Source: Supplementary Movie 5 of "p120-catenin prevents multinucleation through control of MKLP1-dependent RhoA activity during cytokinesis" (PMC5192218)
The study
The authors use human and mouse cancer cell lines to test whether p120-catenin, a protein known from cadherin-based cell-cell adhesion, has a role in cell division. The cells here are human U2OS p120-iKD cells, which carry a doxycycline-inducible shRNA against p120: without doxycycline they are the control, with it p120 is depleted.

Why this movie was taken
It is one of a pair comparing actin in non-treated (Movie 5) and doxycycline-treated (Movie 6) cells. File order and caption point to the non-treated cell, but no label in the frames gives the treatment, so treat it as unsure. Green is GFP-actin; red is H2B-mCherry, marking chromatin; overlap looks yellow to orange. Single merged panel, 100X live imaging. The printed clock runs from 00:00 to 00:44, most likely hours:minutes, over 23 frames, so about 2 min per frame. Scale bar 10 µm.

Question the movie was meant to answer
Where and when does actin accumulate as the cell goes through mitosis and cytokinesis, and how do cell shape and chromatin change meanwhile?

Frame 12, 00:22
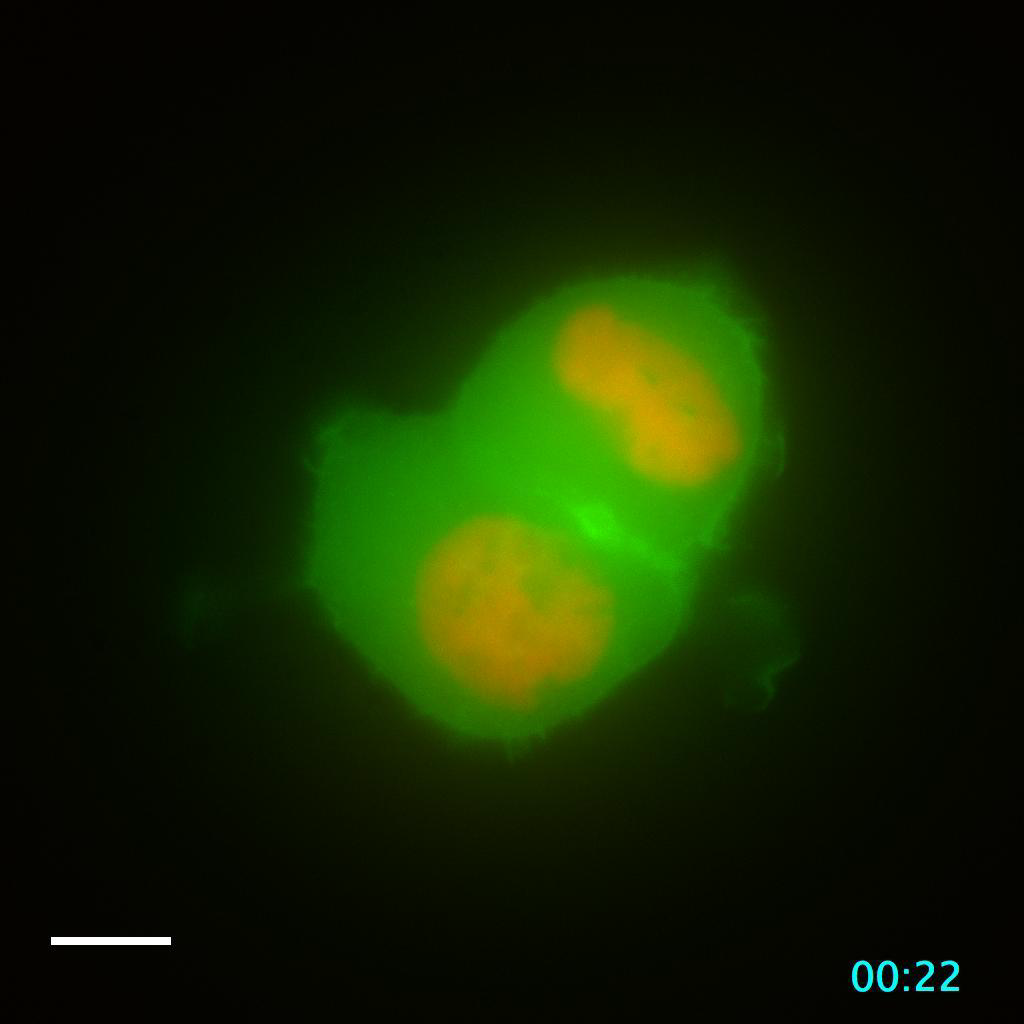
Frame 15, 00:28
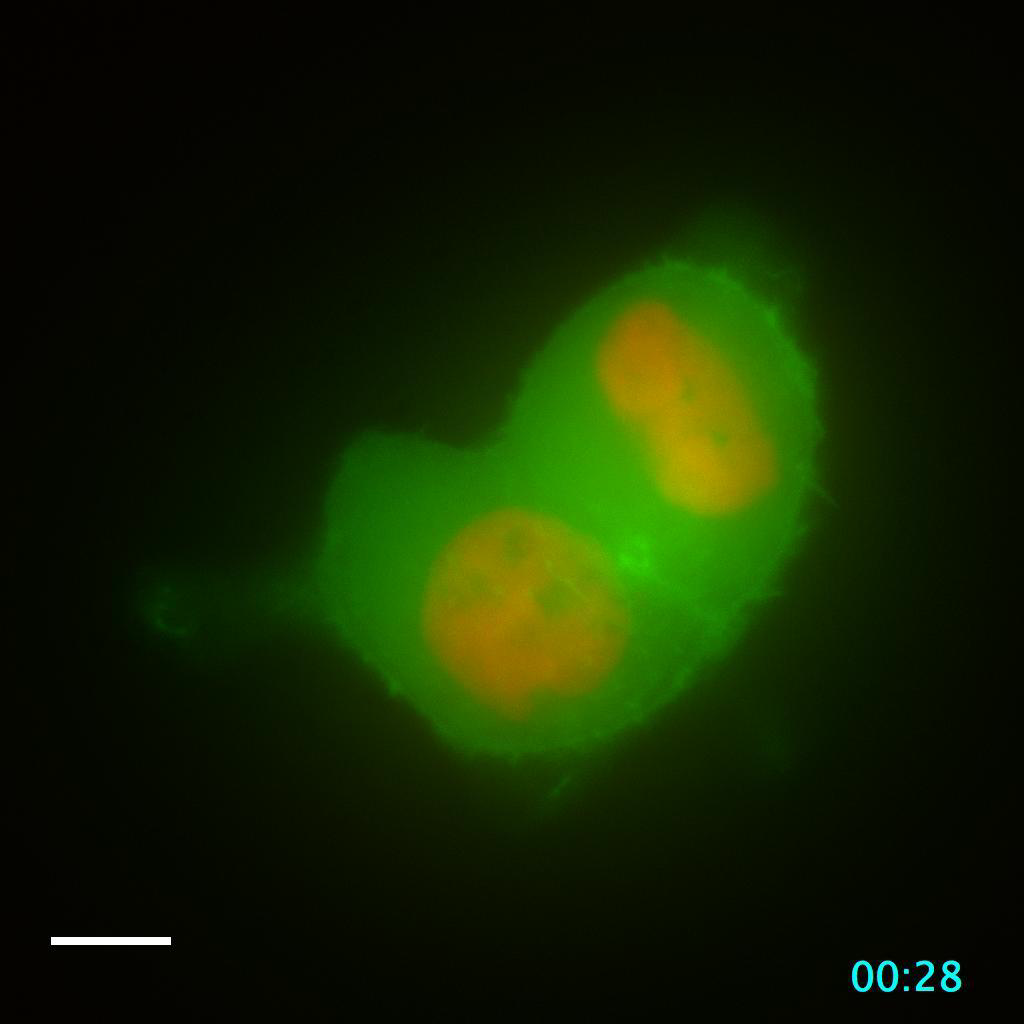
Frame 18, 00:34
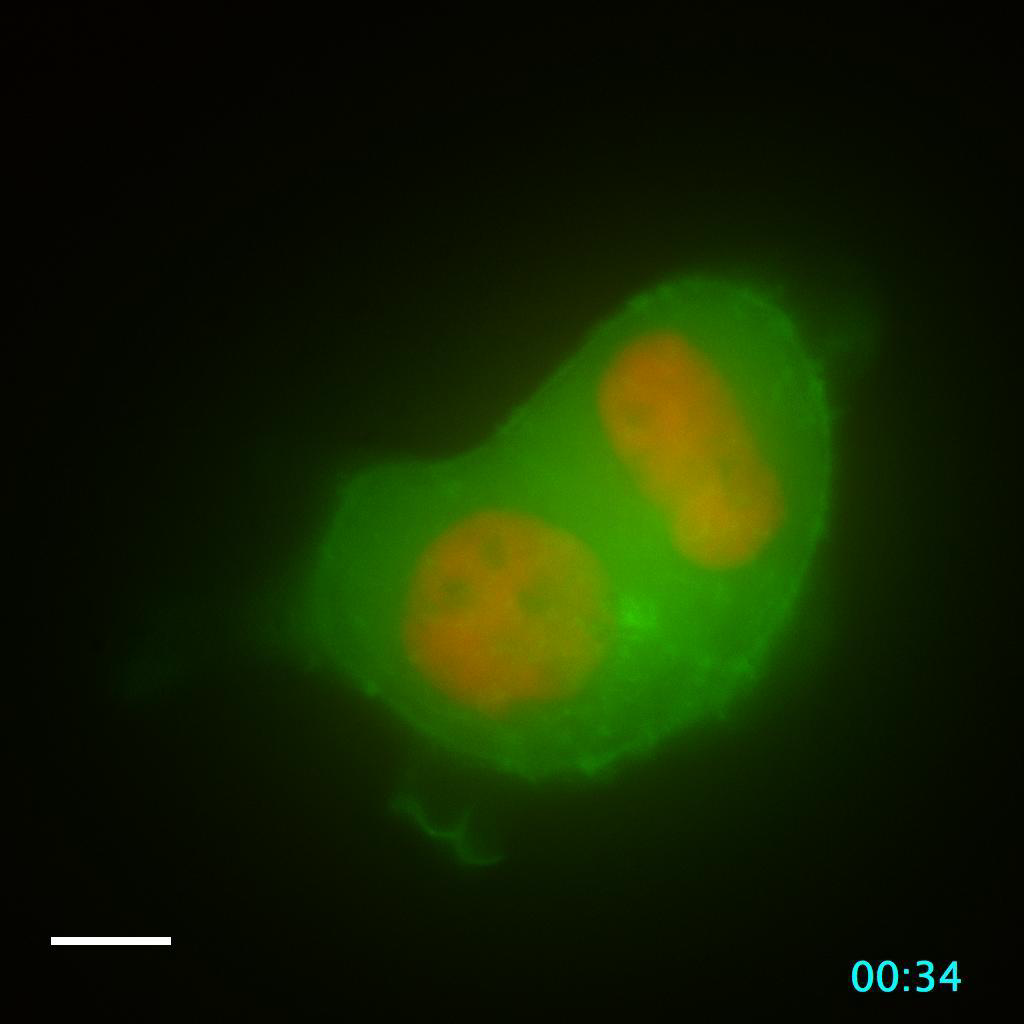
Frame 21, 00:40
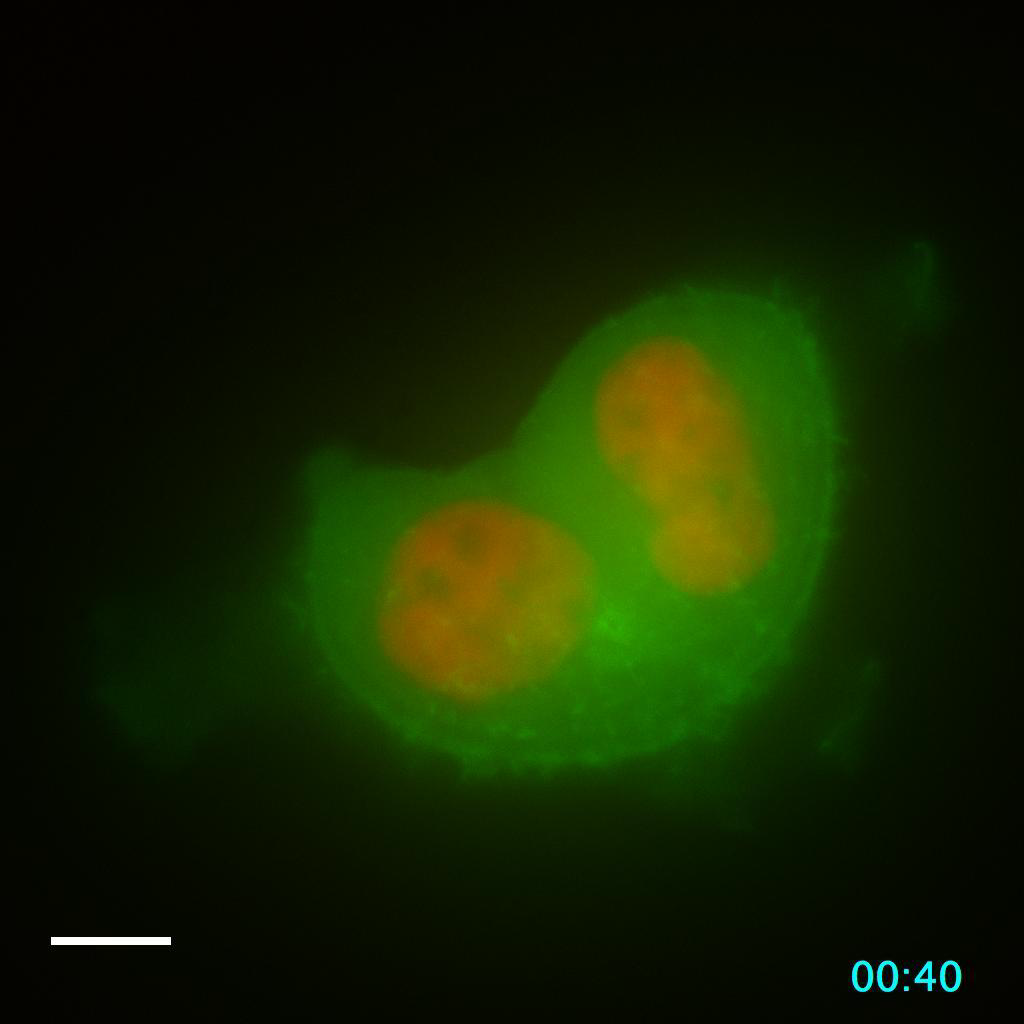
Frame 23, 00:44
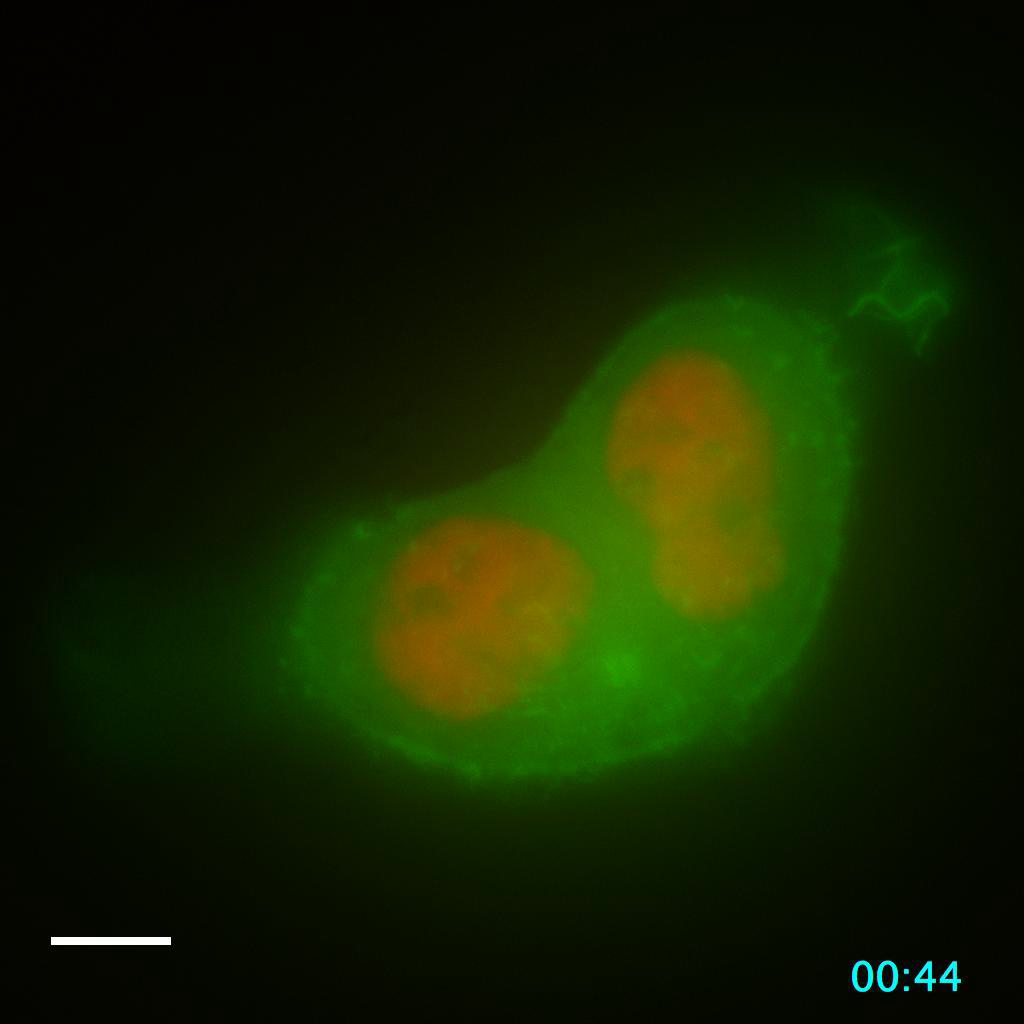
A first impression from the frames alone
The daughters' boundary disappears after an apparently near-complete division, with two nuclei in one smooth outline. Seen: a narrow GFP-actin loop and a line of facing cortices mark the division site at 00:20-00:22. The line and the brightness step between daughters weaken through 00:28-00:30 and are gone by 00:32. One notch is erased, the other becomes a shallow concavity, and the nuclei stay about 20 µm apart. Known: a furrow can regress after strong ingression, leaving a binucleate cell, and flattening daughters can also overlap around an intact bridge. Inference: if this is the untreated control, late regression would matter, because multinucleation would otherwise be credited to p120 loss. GFP-actin expression or light exposure could also cause it. The frames do not decide, and the steady nuclear spacing and compact actin spot favour a bridge weakly.

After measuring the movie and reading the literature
Control daughters' boundary fades, but an actin ring remains
In the single untreated dividing cell filmed for actin, the line between the two daughters fades as they flatten, but a small bright actin ring of about the width of a normal early bridge stays between them to the end, so an ordinary late division is more likely than a failed one, though the movie cannot prove it.

The decisive tests come first: none can be run. There is no membrane or midbody marker, no z-stack, no test of cytoplasmic continuity, and filming stops at 00:44. Everything below concerns one division in one movie.

As a cell finishes dividing, its furrow closes to a thin bridge, and the daughters flatten while still joined. The first reader saw the line between daughters vanish and asked whether an untreated control had failed.

The fading is real. The line passes the random-ray level in 3 of 4 frames from 12 to 15, but in only 2 of 8 from 16 to 23, narrowly and at shifting angles. The score missed frame 14, where the line is visible, so its blanks are weak evidence. The brightness gradient across the plane roughly halves rather than disappears, and the left concavity stays. Bleaching is small: green falls 11% while area grows 36%.

A ring or spot of actin remains. It is the brightest of all interior spots in 14 of 16 frames and second in two. Its width of 1.2-2.3 µm after frame 12 is close to that of an early bridge, 1.5-2 µm. A reopened furrow would be expected to open it to several micrometres, which is not seen. But it widens from 1.17 to 2.33 µm in the last three frames, and another spot equals it in frames 21 and 23. That it is the bridge is inference.

The other movies do not rescue this reading. In untreated Movie 3 a boundary remains detectable in 13 of 13 sampled frames, although barely in one. In depleted Movie 4, where division fails, it drops to background in 4 of 5 late frames. Those are RhoA-probe images with different optics, but on this measure the present cell is more like the failing one. I therefore lowered my estimate. Nuclear spacing, which the reader used, does not separate the outcomes.

Supplementary Fig 3D shows what looks like this cell labelled -dox, ending before the fading. The text speaks of actin position, not fate. Fig 1e shows roughly 6% binucleate untreated U2OS, so a rare failed control is expected and would not upset the paper's population result.

Ordinary late cytokinesis is the best reading at about 70%, late regression about 25%, and imaging alone about 5%. Both biological outcomes are described in PMC9730121, so nothing new is shown. Longer filming with membrane and midbody markers, or bleaching one daughter's cytoplasm, would decide it.

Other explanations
1. Late furrow regression making a binucleate control cell, about 25%. For: line lost in most late frames; right notch reduced; Movie 4's failing cell loses its line whereas control Movie 3 does not; ring FWHM rises in frames 21-23; Fig 1e shows roughly 6% binucleate untreated U2OS (read by eye). Against: no ring opening to several µm; left concavity kept. A residual actin patch in a merged cell is not excluded. Nuclear spacing does not discriminate: Movie 1 control about 22-24 µm in two hand-paired frames, Movie 6 +dox about 20 µm at the end.
2. Optics or focus alone, about 5%. For: widefield, and ventral puncta come into view. Against: real outline change, 11% signal loss. It may contribute to the main explanation.
3. GFP-actin or light damage as a cause of rival 1: untested.

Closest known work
PMC9730121, opened in passages: early bridge 1.5-2 µm, daughters respread, F-actin is cleared before abscission; bridge regression after blebbistatin, binucleation after profilin or Cavin1 loss. Same: ring size, respreading, both outcomes. Differs: perturbed cells for the failures. Left as new: only this cell's unresolved fate.
PMC5331220, opened in passages: MICAL1 clears bridge F-actin. Differs: late bridges after knockdown.
PMC5192218, opened: source.
PMC3909275, PMC5438690: search abstract only, not opened.

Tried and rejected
My first draft used Movie 3 as a precedent for a boundary that disappears and returns. The first score used long straight lines and failed on the curved boundary. A short free-line score found it in 13 of 13 frames, so the precedent is withdrawn. 'The ring never widens' is also withdrawn. Nuclear spacing as evidence for a bridge: rejected. Ray score misses the visible line in frame 14, so late blanks are weak evidence. Automatic pairing merged nuclei in Movie 1; Movie 1 spacing comes from separate-nuclei frames paired by hand. Faint late strands seen by eye are not supported by a consistent score and are not counted. Bleaching and saturation rejected as main causes.

